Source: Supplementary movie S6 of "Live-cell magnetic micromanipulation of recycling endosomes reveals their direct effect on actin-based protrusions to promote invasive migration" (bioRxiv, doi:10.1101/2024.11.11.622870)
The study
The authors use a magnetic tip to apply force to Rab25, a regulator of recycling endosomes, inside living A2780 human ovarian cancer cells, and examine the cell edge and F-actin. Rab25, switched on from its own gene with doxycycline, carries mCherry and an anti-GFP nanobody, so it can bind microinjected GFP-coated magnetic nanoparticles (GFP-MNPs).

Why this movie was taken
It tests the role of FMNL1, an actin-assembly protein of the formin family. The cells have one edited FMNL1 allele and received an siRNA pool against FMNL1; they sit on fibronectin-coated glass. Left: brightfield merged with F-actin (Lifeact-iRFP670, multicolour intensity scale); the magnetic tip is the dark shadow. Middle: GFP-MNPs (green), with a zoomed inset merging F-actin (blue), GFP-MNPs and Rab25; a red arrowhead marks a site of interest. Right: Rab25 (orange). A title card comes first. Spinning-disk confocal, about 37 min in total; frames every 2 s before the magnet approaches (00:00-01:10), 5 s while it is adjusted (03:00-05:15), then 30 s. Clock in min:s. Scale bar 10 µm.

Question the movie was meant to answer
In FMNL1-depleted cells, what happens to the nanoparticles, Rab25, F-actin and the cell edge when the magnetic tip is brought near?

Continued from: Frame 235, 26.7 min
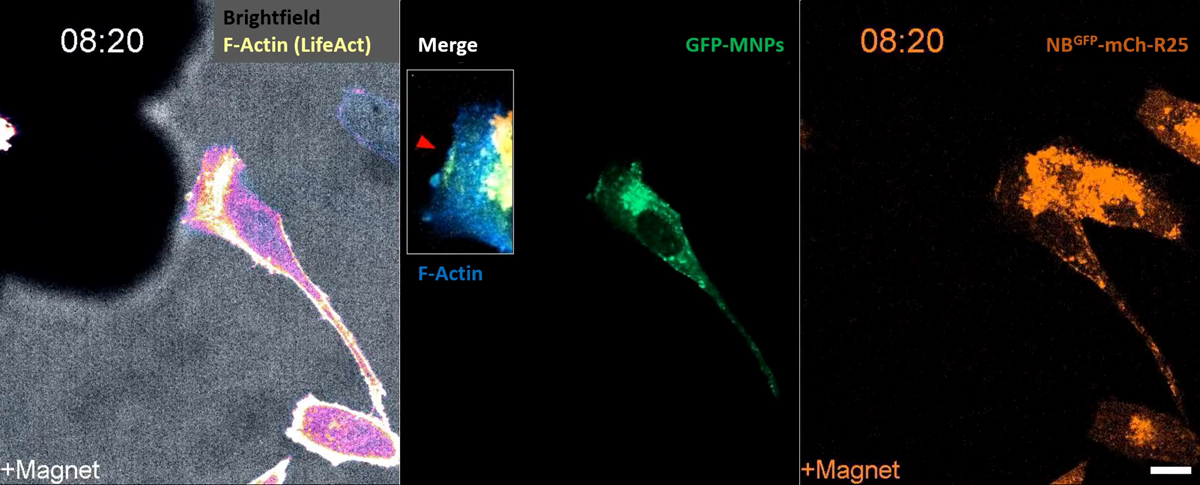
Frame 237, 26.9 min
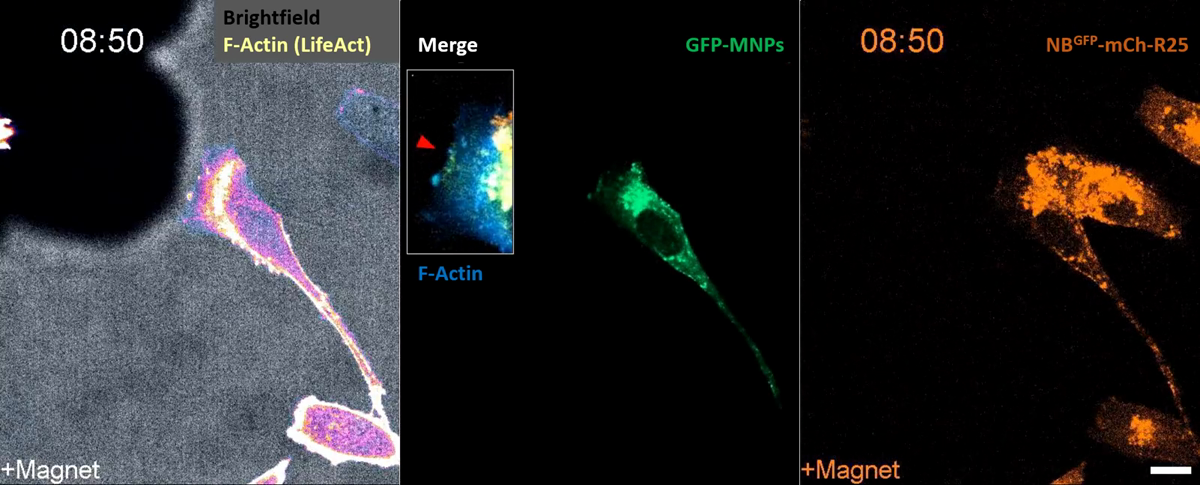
The FMNL1-depleted cell still does not protrude as the magnet moves about 15 µm along its front. The apex of the same lobe is now level with the upper front corner, and the whole front lies about 4-6 µm from the tip, so the pull is probably still strong but tilted toward that corner. Neither corner nor the concave margin advances, and the bleb-like knob keeps its position and length, so the new pull direction has raised no protrusion within 30 s.

Lifeact weakens in the thin rim outside the set-back band, most clearly at the upper corner, although the outline stays. The lower neighbour's Lifeact border thickens at the same time, so focus has probably risen above the thin rim; local actin disassembly is less likely.

GFP-MNPs at the arrowhead and the Rab25 rim also look fainter, consistent with the same focus change, but the particles persist. The main pool stays beside the nucleus. Held particles remain uncoupled from edge advance.

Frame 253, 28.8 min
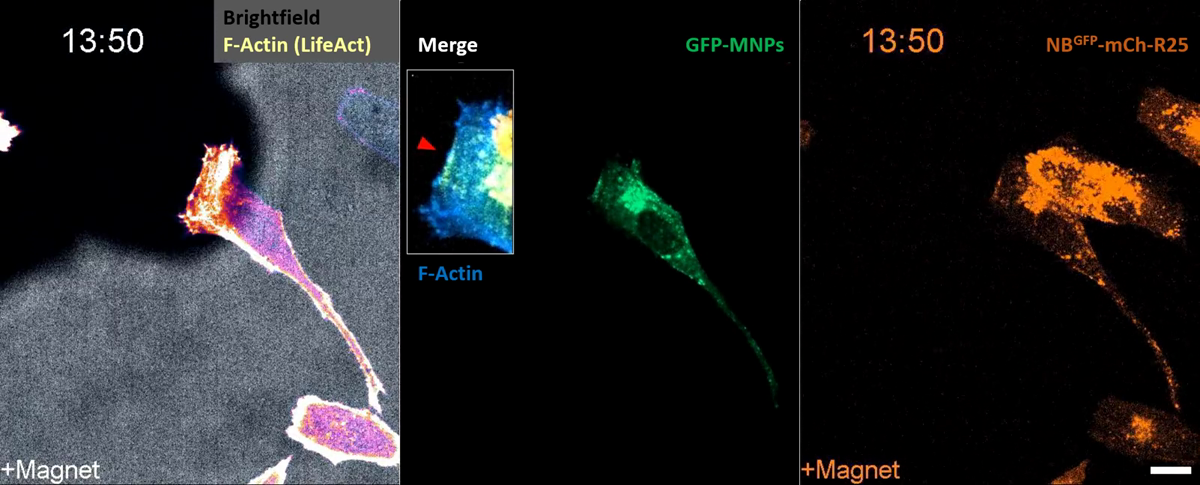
The FMNL1-depleted cell begins to release its rear while its front still does not protrude, even though the magnetic tip creeps forward over these 5 min until its shadow covers the whole broad end. The pull should be stronger but may point partly upward. Both front corners stay pinned, and the margin between them remains concave.

The end of the long process lies along the lower neighbour's border until 12:50, then draws back by about 2-3 µm by 13:50, with a bright Rab25 spot at its tip. Contraction and loss of rear adhesion probably drive this; nothing ties it to the magnet.

Lifeact returns in the outer rim by 09:50 and later resolves a spiky, cable-rich front. The outline does not move, so this supports the view that the rim's fading was a focus effect.

GFP-MNPs persist as a line at the arrowhead, slightly brighter than at 08:50, and a faint Rab25 rim stays with them, while the main pool stays beside the nucleus. More than 10 min after the line appeared, a response merely delayed by a few minutes is less likely. That fits a need for FMNL1, though weak Rab25 delivery could also explain it.

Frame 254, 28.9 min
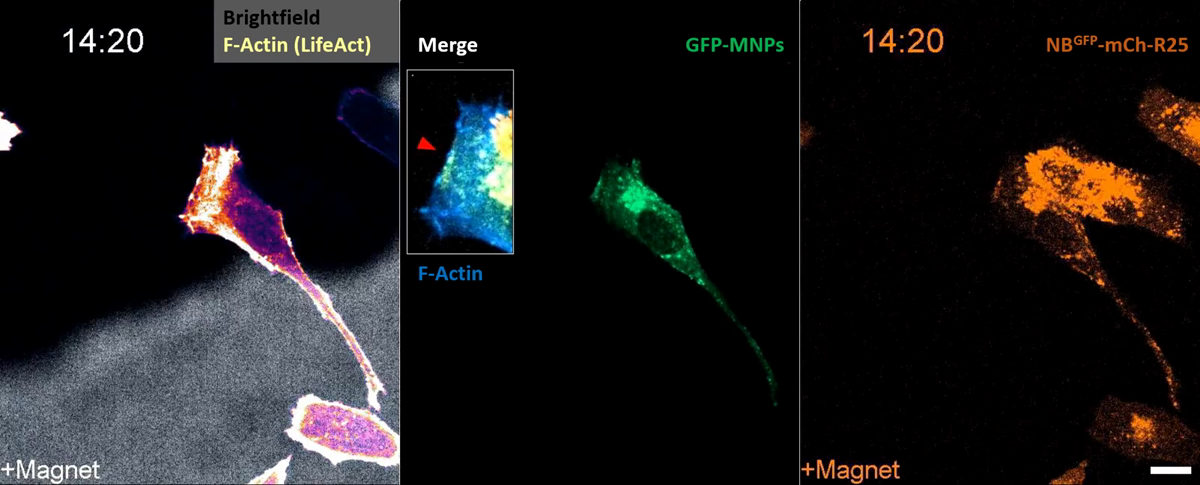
The FMNL1-depleted cell keeps its front in place as the magnetic tip makes its largest recent move: within 30 s the shadow's edge sweeps at least 20 µm, past the nucleus to the start of the long process. The tip now probably overhangs most of the cell, so its pull may point largely upward, or even back toward the cell body, and this is a weaker test of outward protrusion than the preceding minutes.

GFP-MNPs do not visibly follow the tip. The line at the arrowhead persists, as expected if those particles are held at the membrane or cortex, and the main pool stays beside the nucleus. Rab25 shows no matching redistribution.

Both front corners and the concave margin hold, with the same Lifeact cables between them. The rear tip, away from the shadow, draws back by roughly another 1 µm, continuing the release already under way. Lifeact seems to drop over the nucleus only because the shadow removes the brightfield haze there; the actin-lined margins are unchanged, so this is not disassembly.

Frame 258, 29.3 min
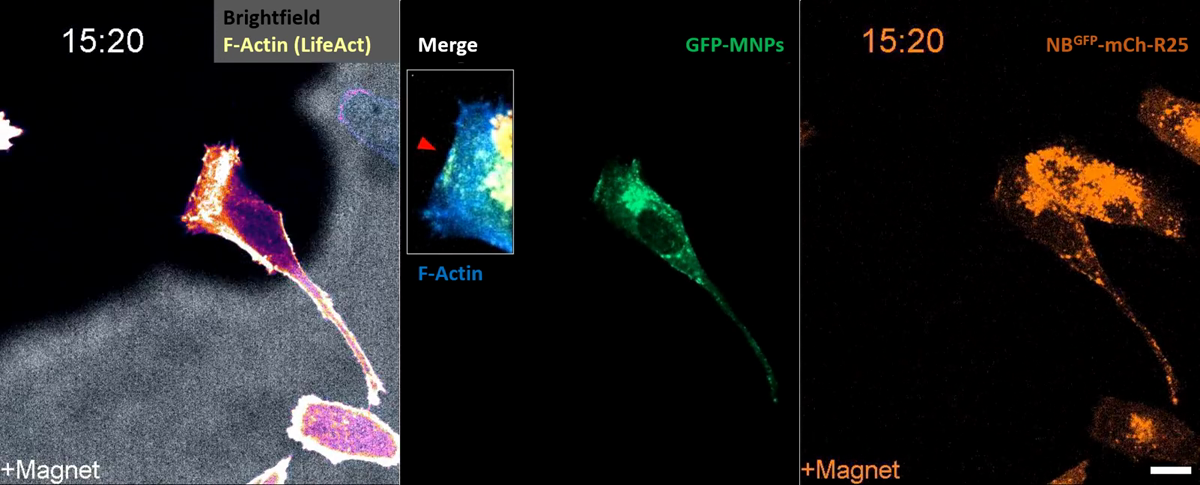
The FMNL1-depleted cell still does not protrude over this minute, while the magnetic tip shifts sideways. The shadow uncovers the uninjected neighbour behind the cell by 15:20, leaving a rounded lobe over the broad end and nucleus. The GFP-MNPs are therefore probably still pulled, but mostly upward or toward the cell body, so this remains a weak test of outward advance.

GFP-MNPs persist as a line at the arrowhead and do not slide back as the tip shifts, which supports their being held at the membrane or cortex. The faint Rab25 rim stays with them, and the main pool stays beside the nucleus.

Both front corners and the concave margin hold their outline. At the rear, the process rounds up into an actin-rich bulb and draws back by about another 1 µm, leaving only a thin actin strand to the neighbour below. Lifeact thins slightly in the rim near the lower front corner as the nuclear void sharpens in the GFP-MNP signal, so a small focus rise is more likely than disassembly. The uncovered neighbour's apparent Lifeact gain comes from returning brightfield light, not new actin.

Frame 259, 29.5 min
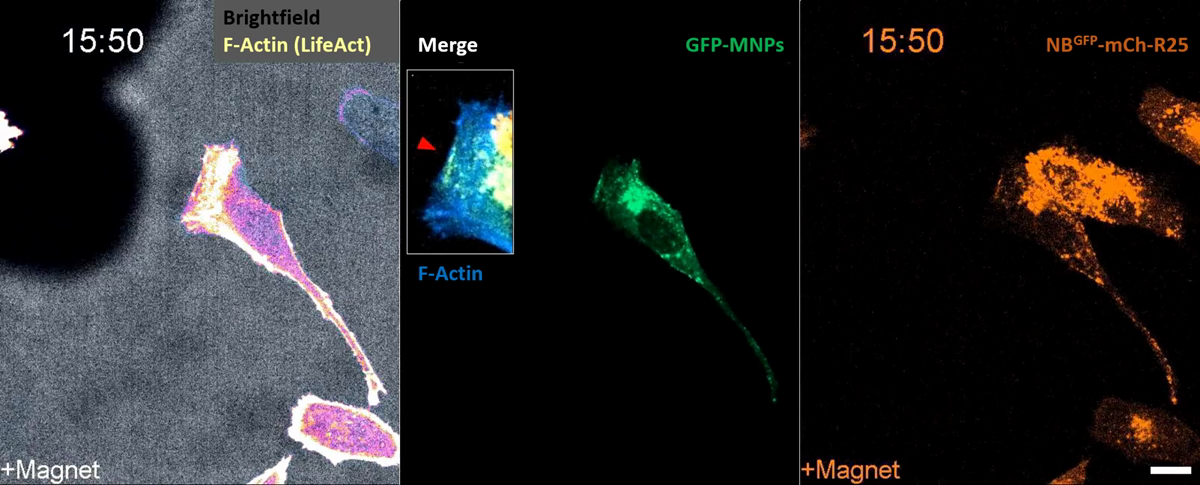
The FMNL1-depleted cell keeps its front in place as the magnetic tip draws back from above it within 30 s. The tip now stands beside the broad end, roughly 11 µm from the lower front corner, so the pull on the GFP-MNPs is probably weaker than when it was overhead but again points outward through the concave margin. This makes the coming minutes a fairer test of protrusion.

So far there is no response: both corners and the margin between them hold. GFP-MNPs keep their line at the arrowhead, so these particles stay at the membrane or cortex despite the change in force direction. The main pool remains beside the nucleus, and Rab25 at that edge is still a faint rim.

Lifeact looks stronger across the whole cell, including over the nucleus, only because brightfield light has returned. The cable pattern is unchanged, which confirms that the earlier dimming was not actin loss.

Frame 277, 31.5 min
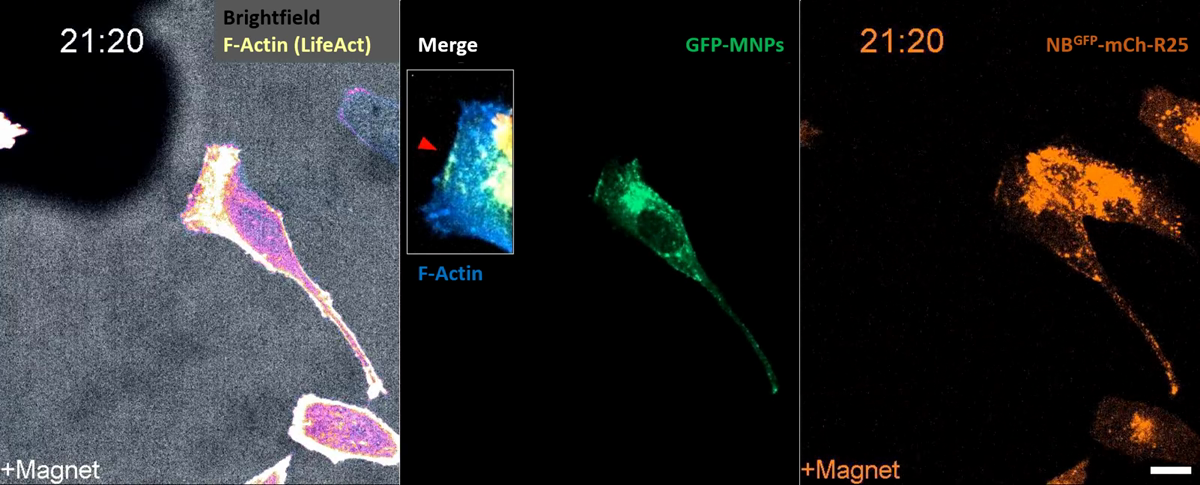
The FMNL1-depleted cell keeps its front in place through five and a half more minutes of a fairer test, while its rear keeps drawing back. The magnetic tip closes from about 13 µm to about 5 µm from the concave margin by 16:50, then slowly backs off to about 9 µm by 21:20, so the pull on the GFP-MNPs is probably strong and outward for most of this time. Neither corner nor the margin advances.

GFP-MNPs still line the membrane at the arrowhead, about 18 min after the line first appeared, without sustained growth. A faint Rab25 rim stays with them, while the main pool remains beside the nucleus, so the captured fraction appears small. Lifeact stays strongest in the set-back band, with no lasting gain at the line.

The rear bulb moves about 2 µm toward the cell body, the thin actin strand to the neighbour is lost by 21:20, and Rab25 collects brightly in the bulb. The cell is therefore not generally immobile; it can release its rear but does not advance its front. That makes a delayed or globally blocked response less likely and fits FMNL1 acting downstream of Rab25, though low delivery remains possible.

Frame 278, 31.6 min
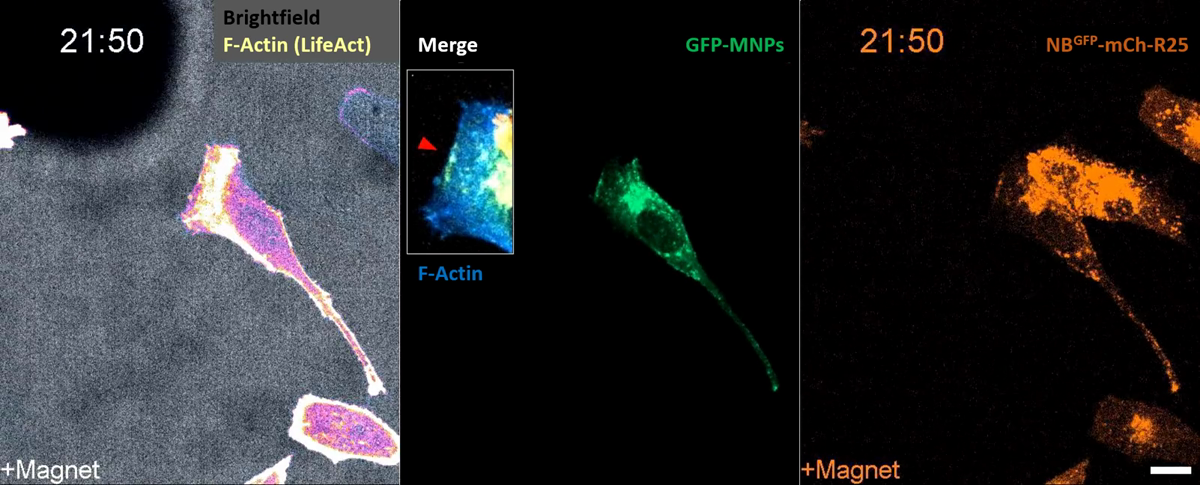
The FMNL1-depleted cell keeps its front shape as the magnetic tip retreats, so easing the force produces no more visible response than applying it did. Within 30 s the nearest part of the tip draws back from roughly 9-10 µm to about 15 µm from the upper front corner, and farther still from the concave margin. The pull on the GFP-MNPs is therefore probably weaker and tilted toward that corner.

The GFP-MNP line stays at the arrowhead rather than dispersing inward. Particles kept there only by the magnet might begin to spread once the force drops, so attachment to the membrane or cortex remains likely, although 30 s is short and some force remains. The main pool stays beside the nucleus, and Rab25 shows no new build-up at that edge.

Lifeact thins slightly around the lower front corner, but its outline and the set-back band persist. That is within the earlier frame-to-frame variation, so it is not evidence of retraction or actin loss.

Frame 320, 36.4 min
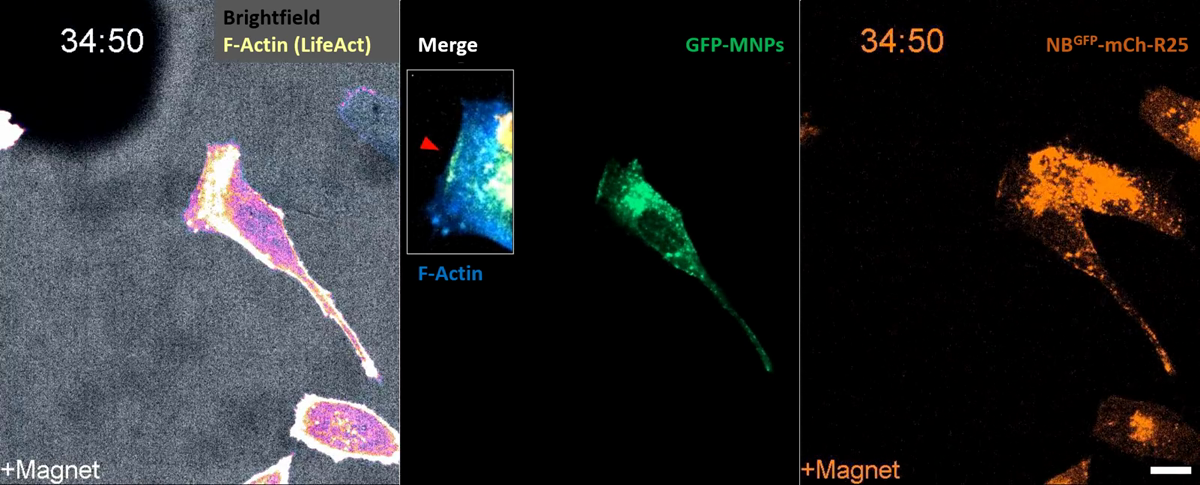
The FMNL1-depleted cell keeps shortening from the rear, and its magnet-facing front now yields slightly instead of advancing. Over these 13 min the end of the long process draws roughly 4 µm toward the cell body, about two thirds of it after 28:20, while the neighbour below barely shifts, so this is not drift. The concave margin and lower front corner also slip inward by about half a micrometre. Actomyosin contraction and gradual release of adhesions probably drive both.

Rab25 stays bright in the rear bulb. In other A2780 work on cell-derived matrix, active α5β1 returns to the surface at the rear, and CLIC3, which acts with Rab25, is needed for the cell body to be released (PMC3507630), so this pool may belong to rear release; nothing here reports integrin.

The tip is nearly stationary, about 15-17 µm from the upper front corner, so the pull is steady though probably moderate. GFP-MNPs still line the membrane at the arrowhead as a more continuous streak, and the Rab25 rim stands out more clearly from the cytoplasm behind it, moving inward with the edge. Particle retention without advance, half an hour after capture, fits FMNL1 acting downstream, but low Rab25 delivery remains an alternative.

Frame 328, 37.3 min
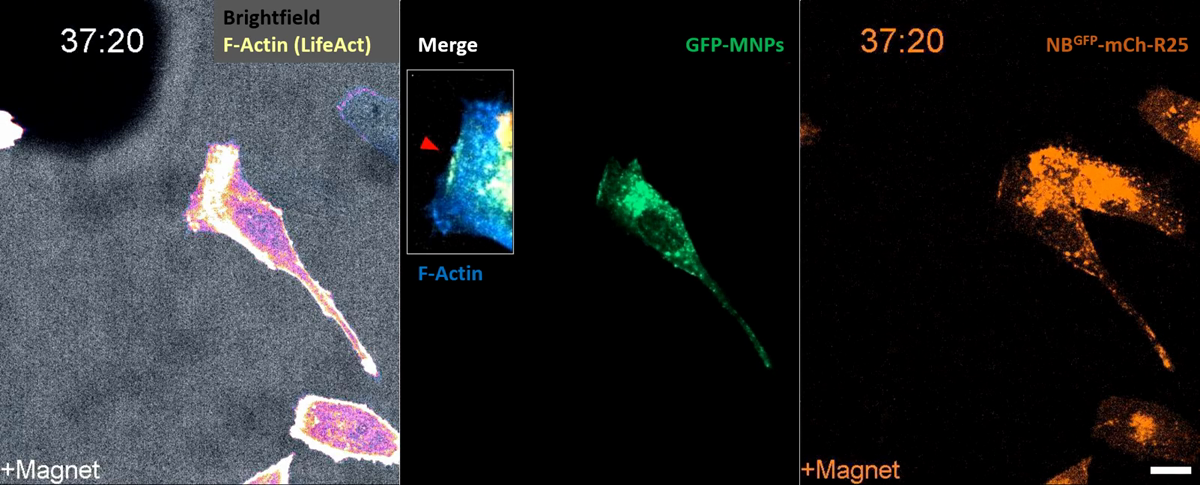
The FMNL1-depleted cell ends the recording with GFP-MNPs and a thin Rab25 rim still held at the membrane facing the magnet but no protrusion there. Over these last two and a half minutes the particle line stays about twice as bright as the cytoplasm just behind it, and the Rab25 rim keeps the same contrast, so neither pool is growing or dispersing. Their close match along the margin makes it likely that Rab25 endosomes are held with the particles, which weakens the case for completely failed delivery.

Lifeact still peaks in the set-back band. The small actin nubs beside the streak do not grow outward, the spikes at the lower front corner thin slightly, and the margin rests at or just behind where it was before the magnet. The rear tip draws in about 1 µm more, about 0.4 µm/min as in the minutes before, so rear shortening continues while the front stays still.

Over about 34 min with the magnet, particle capture and edge advance stay uncoupled. This fits FMNL1 acting downstream of Rab25, but one cell with a modest captured pool cannot prove it; FMNL1-replete cells under the same pull are the needed comparison.

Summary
Rab25 marks recycling endosomes that return cargo to the plasma membrane. Here a nanobody on Rab25 binds GFP-MNPs, so a magnetic tip should pull Rab25 endosomes toward one edge. FMNL1, which promotes actin filament growth, is depleted.

From 00:00 to 01:10 (movie clock), the cell holds a steady shape, with GFP-MNPs densest between the nucleus and the broad front. By 03:00, the first image labelled magnet-on, a line of GFP-MNPs and a matching broken Rab25 rim already lie along the margin at the arrowhead; the tip itself comes into view at 03:15. The line then persists with little change in brightness to 37:20, through the tip passing overhead (about 14:00–15:20), returning to the side and partly retreating at 21:50. The main pool stays beside the nucleus.

The margin stays concave between its corners. It bows out by at most about 0.8 µm early on, raises one small actin-rimmed, bleb-like knob near 07:50, and from about 18 min slips back to or just behind its resting position. Lifeact shows no lasting gain at the line. The rear process lets go of its site beside the lower neighbour after 12:50 and shortens to the end.

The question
In this FMNL1-depleted cell, a small fraction of GFP-MNPs and some Rab25 are held at the edge facing the magnet, but local F-actin does not rise durably and the edge does not protrude beyond a sub-micrometre, temporary shift. The frames at 01:10, 03:00, 07:50 and 37:20 show this: the line and rim appear and persist while the outline barely changes.

The movie answers clearly for particle persistence and the edge, and only partly for what started the capture and for F-actin: the line forms in the unrecorded gap before the tip is seen, and focus shifts alter Lifeact. By contrast, in the study's movie S2, made without FMNL1 depletion, a cell that gathers particles at a corner grows a Lifeact-rich spike there by about 25 min. The two cells differ in shape and pull, so this fits FMNL1 acting downstream of Rab25 delivery but cannot prove it, and low delivery remains possible.

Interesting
1. GFP-MNPs and Rab25 stay at the margin when the tip moves overhead or backs away. They may be trapped by cortical actin or docked at the membrane. I am fairly sure of the persistence but unsure of the cause, since some force always remains. Removing the magnet fully, with FRAP or mild latrunculin treatment, would test it.

2. Lifeact stays strongest in a band set back from the margin, over the main GFP-MNP pool. This could be contractile actin that holds endosomes back, or just a thicker part of the cell. Confidence in a barrier is low. Myosin II imaging, z-stacks and ROCK inhibition during pulling would distinguish them.

3. The rear process shortens by about 12 µm between 12:50 and 37:20, about 8 µm of it after 15:20, while the front does not advance, and Rab25 collects in the retracting bulb. Rear retraction may therefore proceed without front advance. In A2780 cells on cell-derived matrix, Rab25's partner CLIC3 is needed for release of the cell body (PMC3507630), but any link to Rab25, FMNL1 or the magnet here is a guess. Paxillin and active α5β1 imaging in control and depleted cells, with and without the magnet, would test it.

